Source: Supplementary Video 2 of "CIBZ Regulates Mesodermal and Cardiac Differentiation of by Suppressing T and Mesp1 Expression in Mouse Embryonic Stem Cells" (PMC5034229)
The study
The authors ask whether the BTB-domain zinc finger protein CIBZ affects how mouse embryonic stem cells (ESCs) differentiate, especially towards mesoderm and heart muscle, using CIBZ knockout and CIBZ-overexpressing ESCs.

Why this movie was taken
Embryoid bodies (EBs, aggregates of differentiating ESCs) were grown in rotary suspension without LIF for 5 days, then plated singly in gelatin-coated 24-well dishes and inspected daily for spontaneous beating. This movie should show a CIBZ−/− EB culture at day 10 of differentiation. Single panel, live, unstained, phase-contrast microscope with a video camera; no fluorescent marker, so brightness and colour report no specific molecule. Frame interval, duration and scale are not given; there is no clock or scale bar.

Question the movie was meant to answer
Does any part of the culture move spontaneously, and if so where, how extensively and with what rhythm?

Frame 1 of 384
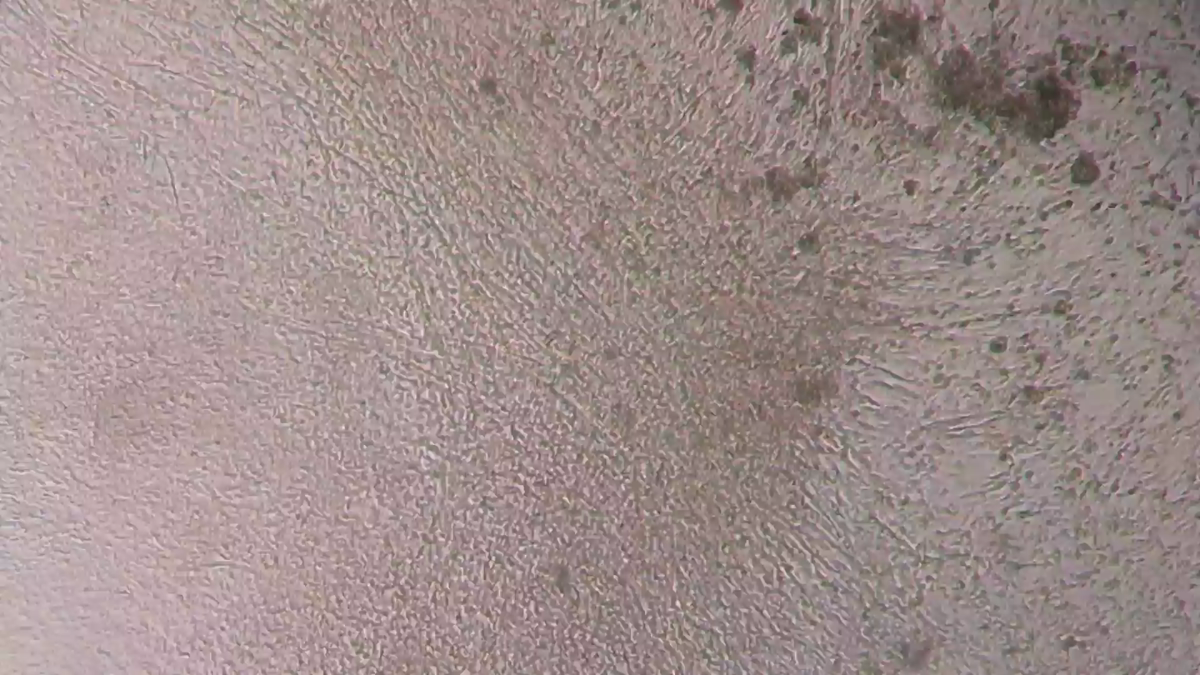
An embryoid body that attached about five days ago has spread into a continuous sheet, and the question is whether any of its CIBZ−/− cells have become working heart muscle. In embryoid bodies generally, leaving LIF lets ESCs exit pluripotency and form the three germ layers; some mesoderm becomes cardiomyocytes. These immature cells pace themselves through membrane currents and calcium release from the sarcoplasmic reticulum. Calcium then drives sarcomere shortening, and gap junctions spread each beat to neighbours, so a patch twitches together and tugs on passive tissue around it. If CIBZ influences mesoderm choice, its loss could change how much beating tissue appears.

Here the culture is crowded and probably multilayered in its core, where overlapping cells scatter light and individual outlines blur. From the core's margin, elongated cells fan out in parallel bundles onto sparser, flatter outgrowth; they look fibroblast- or smooth-muscle-like, but shape alone cannot assign a lineage. Dark, rounded clumps over the outgrowth are probably dead or shed cells. The closely packed sheet in the close-up shows no distinct border that would mark a cardiac patch. One still frame cannot reveal contraction, so cardiac function remains open until tissue shifts and recoils repeatedly.

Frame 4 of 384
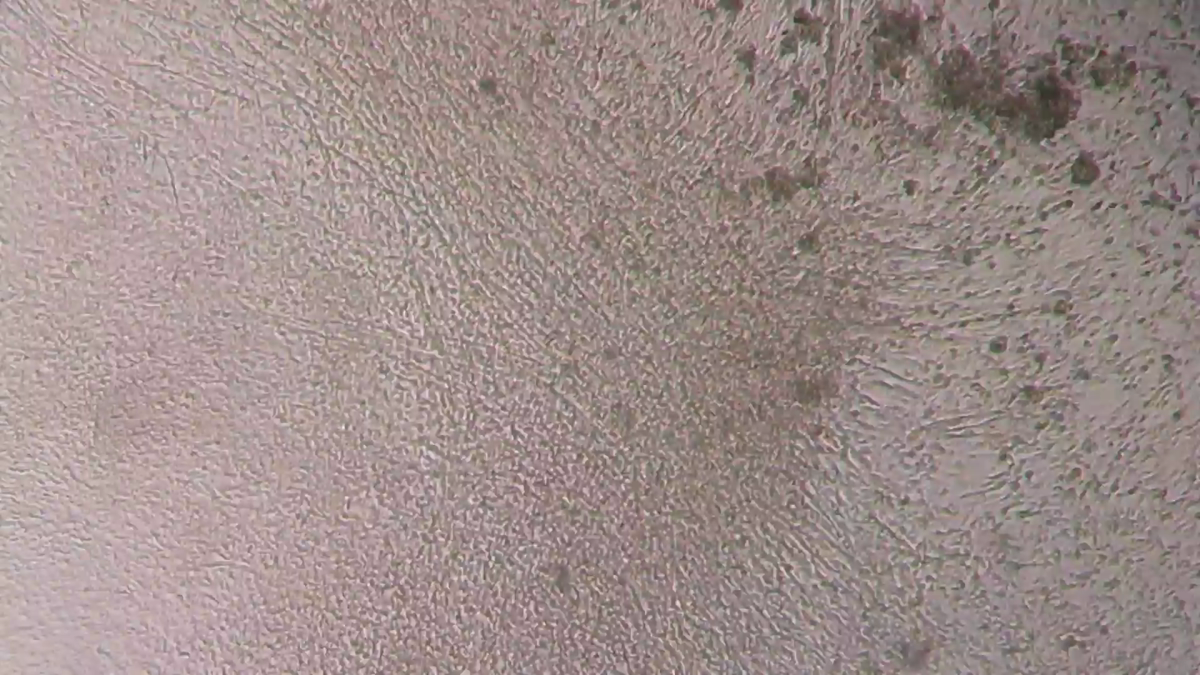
The tissue is mechanically quiet over this interval: neither the dense core, the bundles fanning from its margin nor the packed sheet in the close-up shortens or recoils. The sheet's fine lines and grain keep their positions relative to one another, and the faint changes in its texture are no larger than video noise. The bundles beside the core, which would be tugged if a neighbouring patch contracted strongly, also stay put.

This does not yet argue against heart muscle. Immature cardiomyocytes in embryoid bodies typically rest between beats, while calcium is pumped back into the sarcoplasmic reticulum or out of the cell and the membrane slowly drifts back to threshold. Three frame steps, at an unknown frame interval, could easily fall within such a pause. Equally, this region may contain no beating cells, or twitches too small to resolve, so any effect of losing CIBZ remains open.

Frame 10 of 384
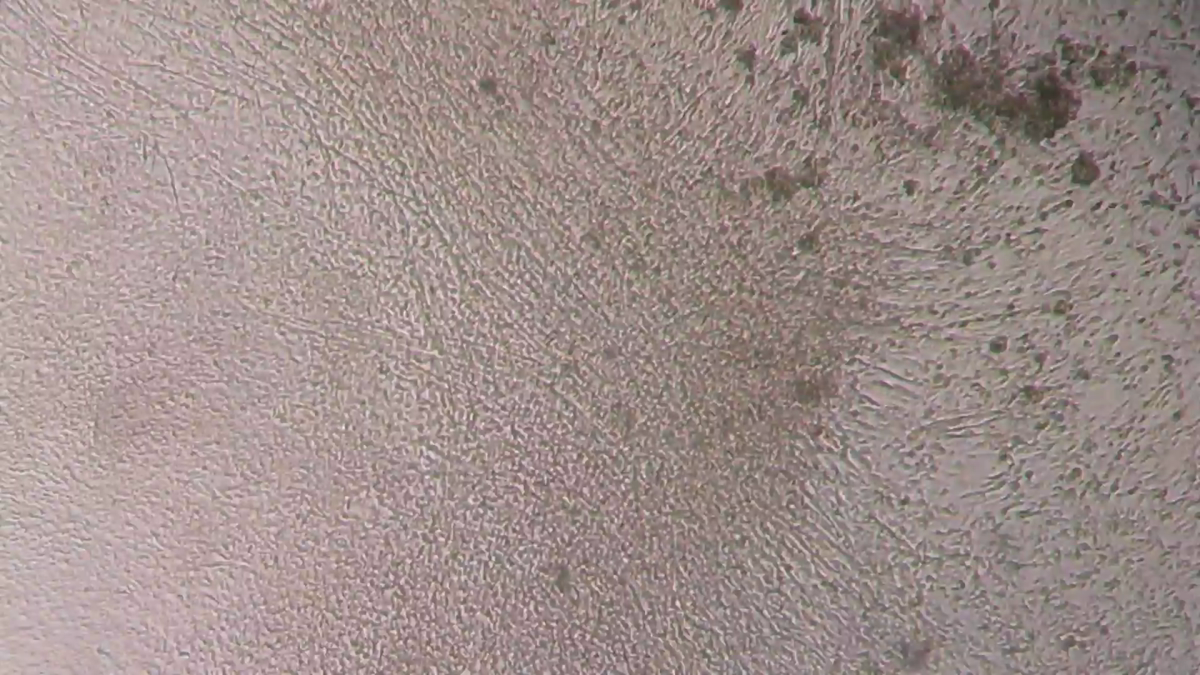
The core begins to contract at the end of this interval. Through frame 9 its tissue stays where it lay, though frames 6 to 9 are almost the same image repeated and so prove little about rest. At frame 10 the dense core and its margin take a first small step away from the sparse outgrowth, toward the band of aligned elongated cells that enters the core from the opposite side. The packed sheet in the close-up does not join in.

That localised, directed shift is what the first moments of a twitch would look like: an action potential opens calcium channels, calcium rises in the cytosol and sarcomeres start to shorten, dragging attached neighbours. Compression noise would not move cells together in one direction. A single small step cannot yet be told from a brief jolt, however, so the reading depends on whether the tissue keeps moving and then returns. If it does, some CIBZ−/− cells have become working muscle, probably heart muscle.

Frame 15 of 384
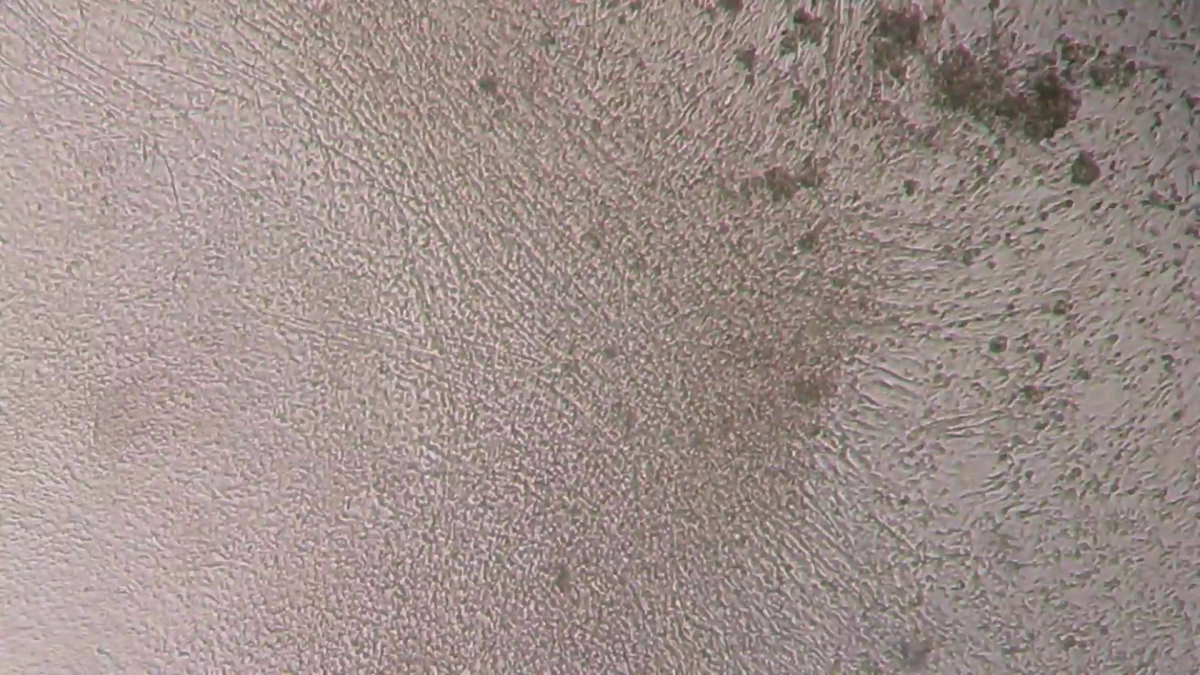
The core completes a visible twitch. It is pulled farthest by about frame 12 and has moved most of the way back by frame 15. Cells in the dense core shift together toward the aligned band, while the tissue at the core's outgrowth-facing margin is drawn after them and comes back later. The shift is tiny, roughly a thousandth of the field's width, but it has one direction and a return, which flickering grain lacks. The packed sheet and the sparse outgrowth barely move.

Shortening over two or three frames followed by a slower return is the signature of muscle: calcium release engages the sarcomeres quickly, then its removal lets the stretched surroundings pull the tissue back. The far end of the aligned band shifts a frame or two after the core, which could be conduction or the poor sharpness of these early frames. A spontaneous twitch here fits cardiomyocytes having formed without CIBZ. One beat does not give a rhythm.

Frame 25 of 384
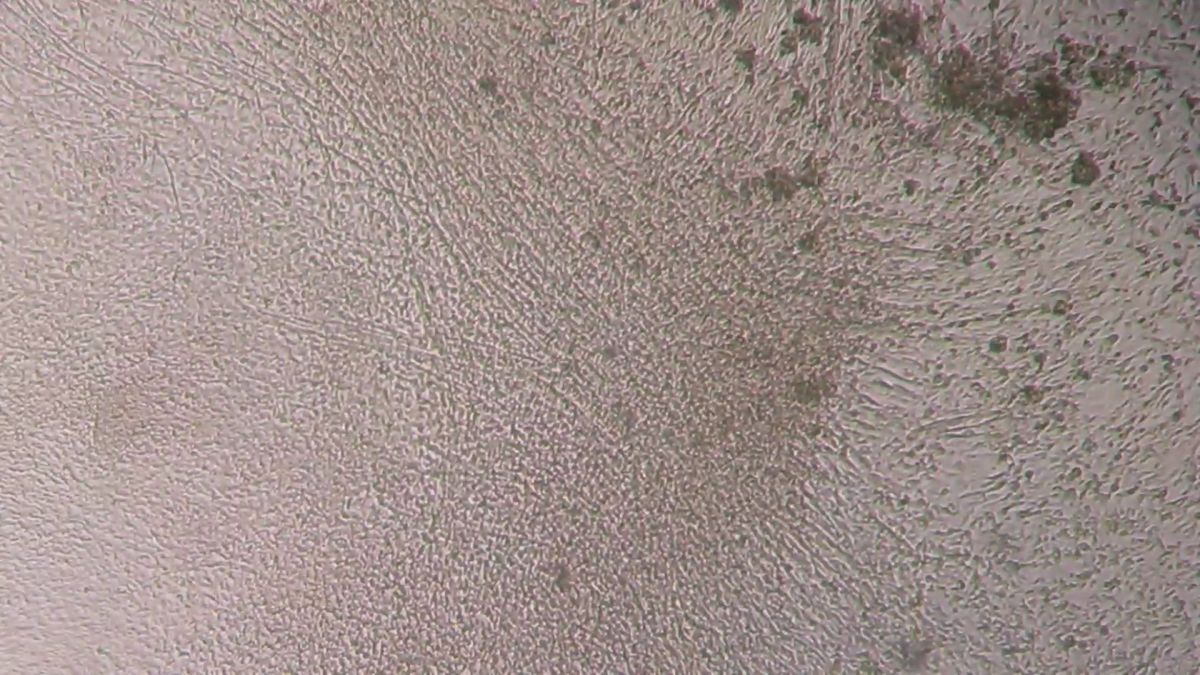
The core comes to rest and then beats again. It lies still from about frame 17 to 21, contracts again with its peak near frame 23, and is already relaxing at frame 25. The same cells move in the same direction as before, toward the aligned band, and the far end of that band now moves almost at the same moment as the core. The packed sheet and the outgrowth beyond the core's margin stay put.

A second twitch from the same tissue makes an accidental jolt unlikely, because a jolt would move the whole field. This is spontaneous beating, the hallmark of embryoid-body cardiomyocytes. The rest between beats is when a pacemaker cell's membrane drifts back to threshold; in cardiomyocytes made from mouse ESCs this drift depends on the pacemaker current I_f, sodium–calcium exchange and calcium release from the sarcoplasmic reticulum (PMC6042741). The two beats start about 11 frames apart.

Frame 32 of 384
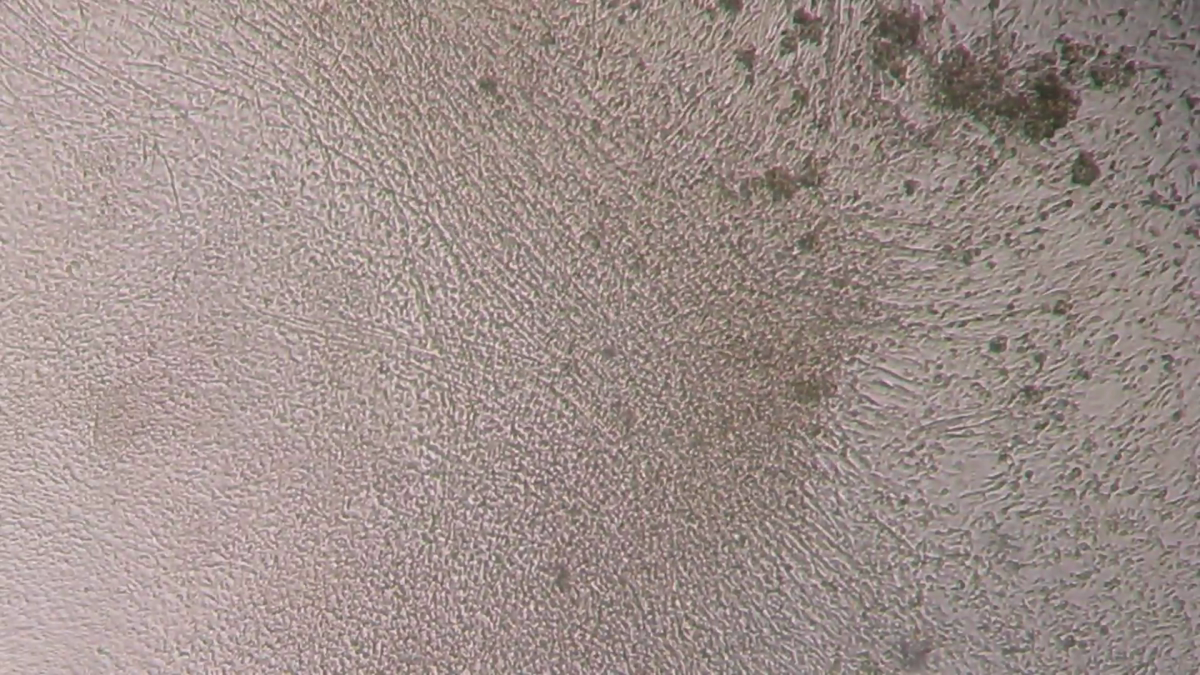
The core finishes relaxing and starts its third beat, so frame 32 catches it contracted. Its cells are displaced toward the aligned band, close to the greatest excursion of the beat, after lying at rest for a few frames beforehand. The margin facing the outgrowth has not yet been pulled its full distance.

The onset is steep: within about two frames the core goes from rest to nearly full shortening. Cardiomyocytes shorten this fast because calcium entering through the membrane triggers a larger release from the sarcoplasmic reticulum throughout the cell. Fibroblast-like actomyosin, which acts over minutes, cannot produce such a step. The third beat starts about 9 frames after the second. The frame rate is unknown, but at an ordinary 25 to 30 frames per second this would be about a third of a second, probably around three beats per second.

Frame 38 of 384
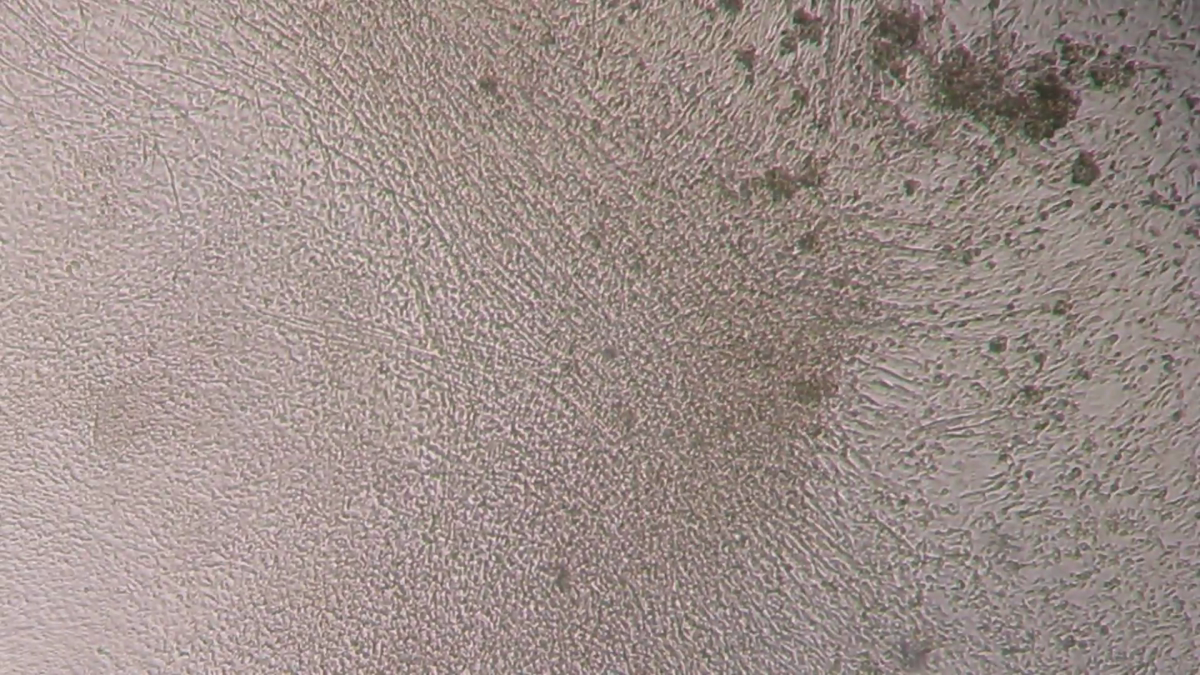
The core relaxes from its third beat and returns to rest. Its cells slide back toward the outgrowth margin, quickly at first and then more slowly, and they have settled by about frame 37 or 38. The fanned bundles at the margin are released as the core comes back toward them. On the other side, the aligned processes return to their resting lines, while the granular packed sheet next to them hardly moves.

The return takes roughly twice as long as the shortening. In cardiomyocytes that asymmetry is expected, since calcium must be pumped back into the sarcoplasmic reticulum or exported before cross-bridges let go; elastic recoil of the stretched margin probably does the rest. Nothing in unstained tissue reports calcium directly. By frame 38 the tissue is in the pause before another beat.

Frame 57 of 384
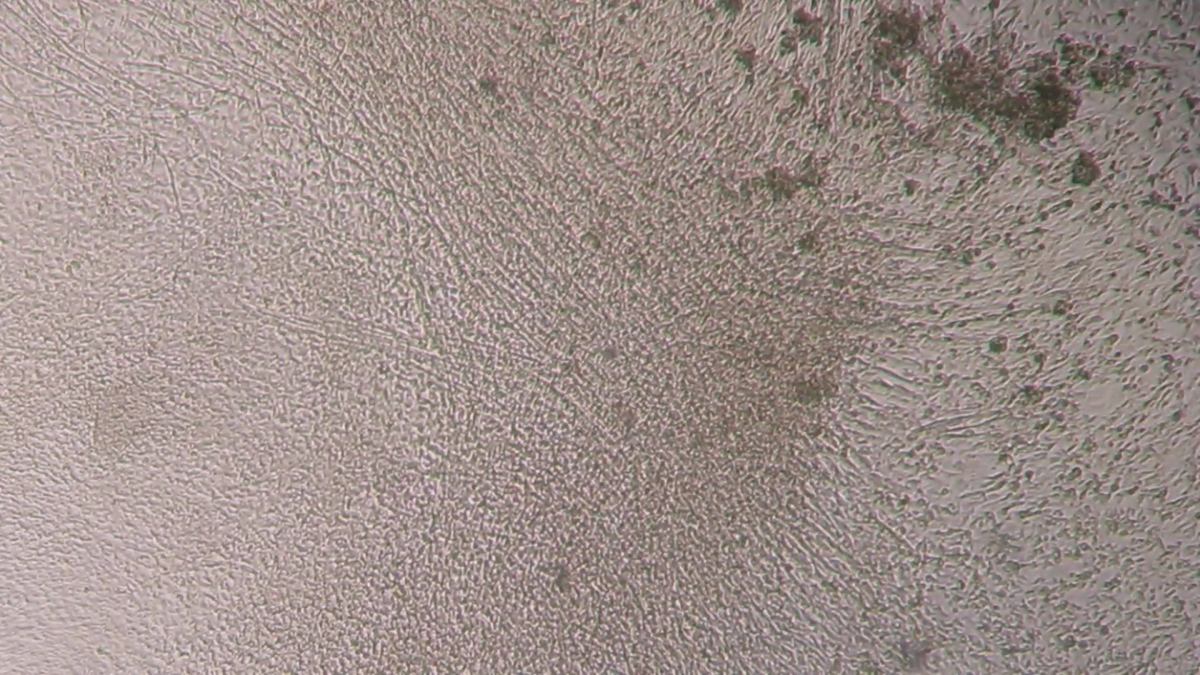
The tissue beats twice more and is at rest again by frame 57. The peaks fall near frames 42 and 51, about 9 frames apart, the same spacing as the preceding beat. The core and the far end of the aligned band contract almost together each time, although they are separated by a large part of the field.

Such distant patches keeping one rhythm, beat for beat, are most simply explained by electrical coupling: gap junctions pass each action potential along a connected strand of muscle cells, so one pacemaker drives them all. Mechanical tugging alone is less likely, because the two ends do not move in the same direction; each is drawn toward its own region of shortening. The two strips that shorten most lie on the band of aligned cells, one where it enters the core and one at its far end, so at least part of that band is probably cardiac muscle rather than passive fibroblast-like tissue.

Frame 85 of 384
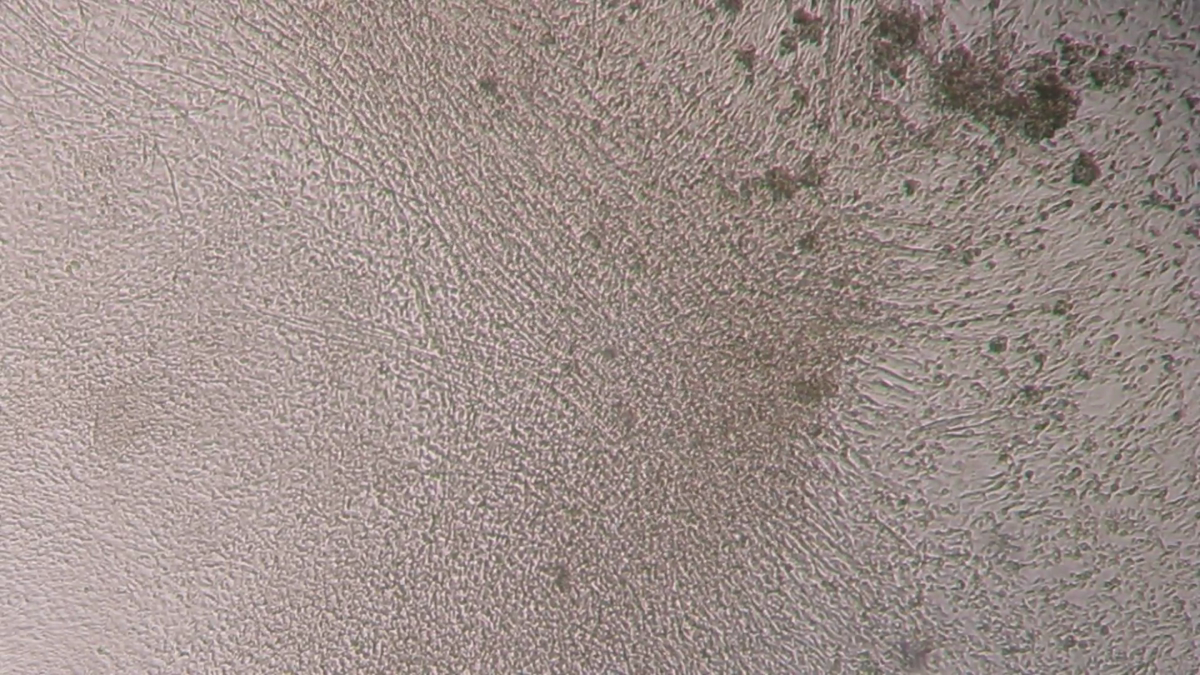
Regular beating continues with three more contractions, peaking near frames 60, 69 and 78, and the tissue is at rest at frame 85. Spacing stays at about 9 frames and varies by only a few percent, so the pacemaker is steady. The moving area covers about a fifth of the field: the dense core, its outgrowth-facing margin and the aligned band.

The limits of that movement are informative. The dark, probably dead clumps resting on the outgrowth do not rock, the sparse outgrowth cells keep their places and most of the packed sheet is still. Twitching cells pull on the tissue they are joined to, but this pull fades within a short distance beyond the core's margin, where thin, well-anchored cells probably absorb it. The still regions may hold no cardiomyocytes. They also show that the movement is not camera shake, which would shift everything equally.

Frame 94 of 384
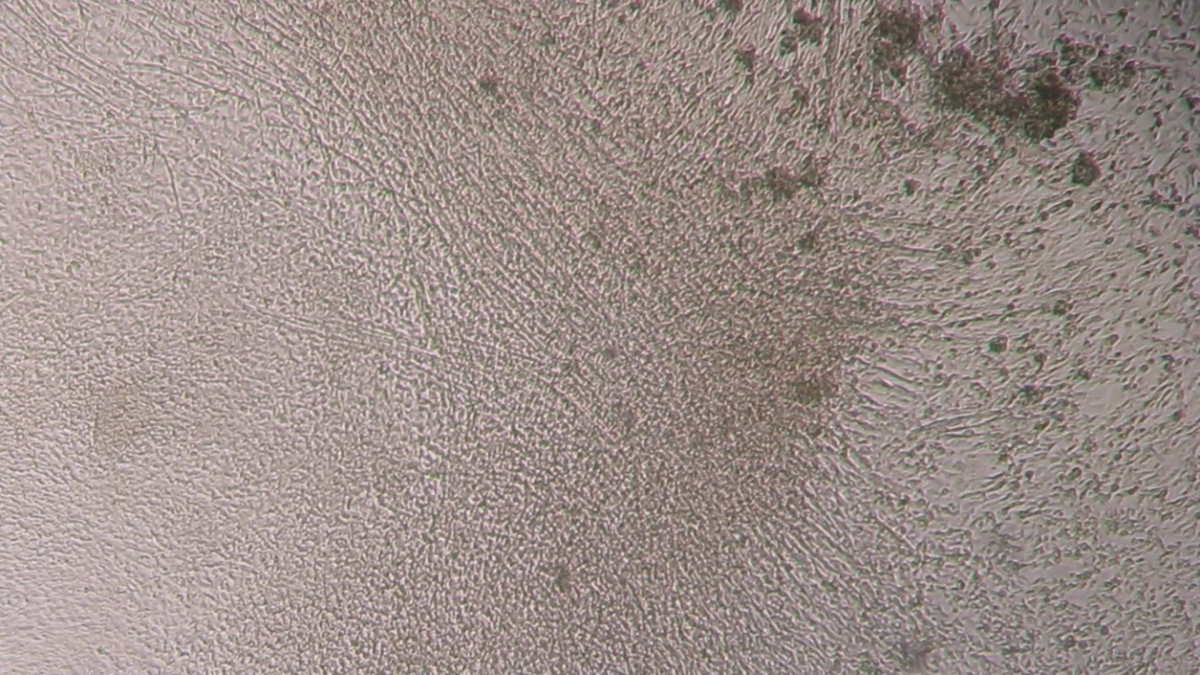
The tissue makes one beat in this interval, starting near frame 86, peaking at about 88 and fully relaxed by frame 94. The core, its margin and the far end of the band all take part, as in the beats before, and each returns to its earlier resting place.

The interval shows one nearly complete cycle. The core spends roughly two to three frames beyond half of its peak displacement and lies close to rest for about the last third of the cycle. A short twitch with a rest before the next one indicates separate contractions, each followed by relaxation, rather than sustained spasm or fibrillation, in which neighbouring patches would move out of step. The repeat to the same resting position also argues that little net remodelling occurs from one beat to the next.

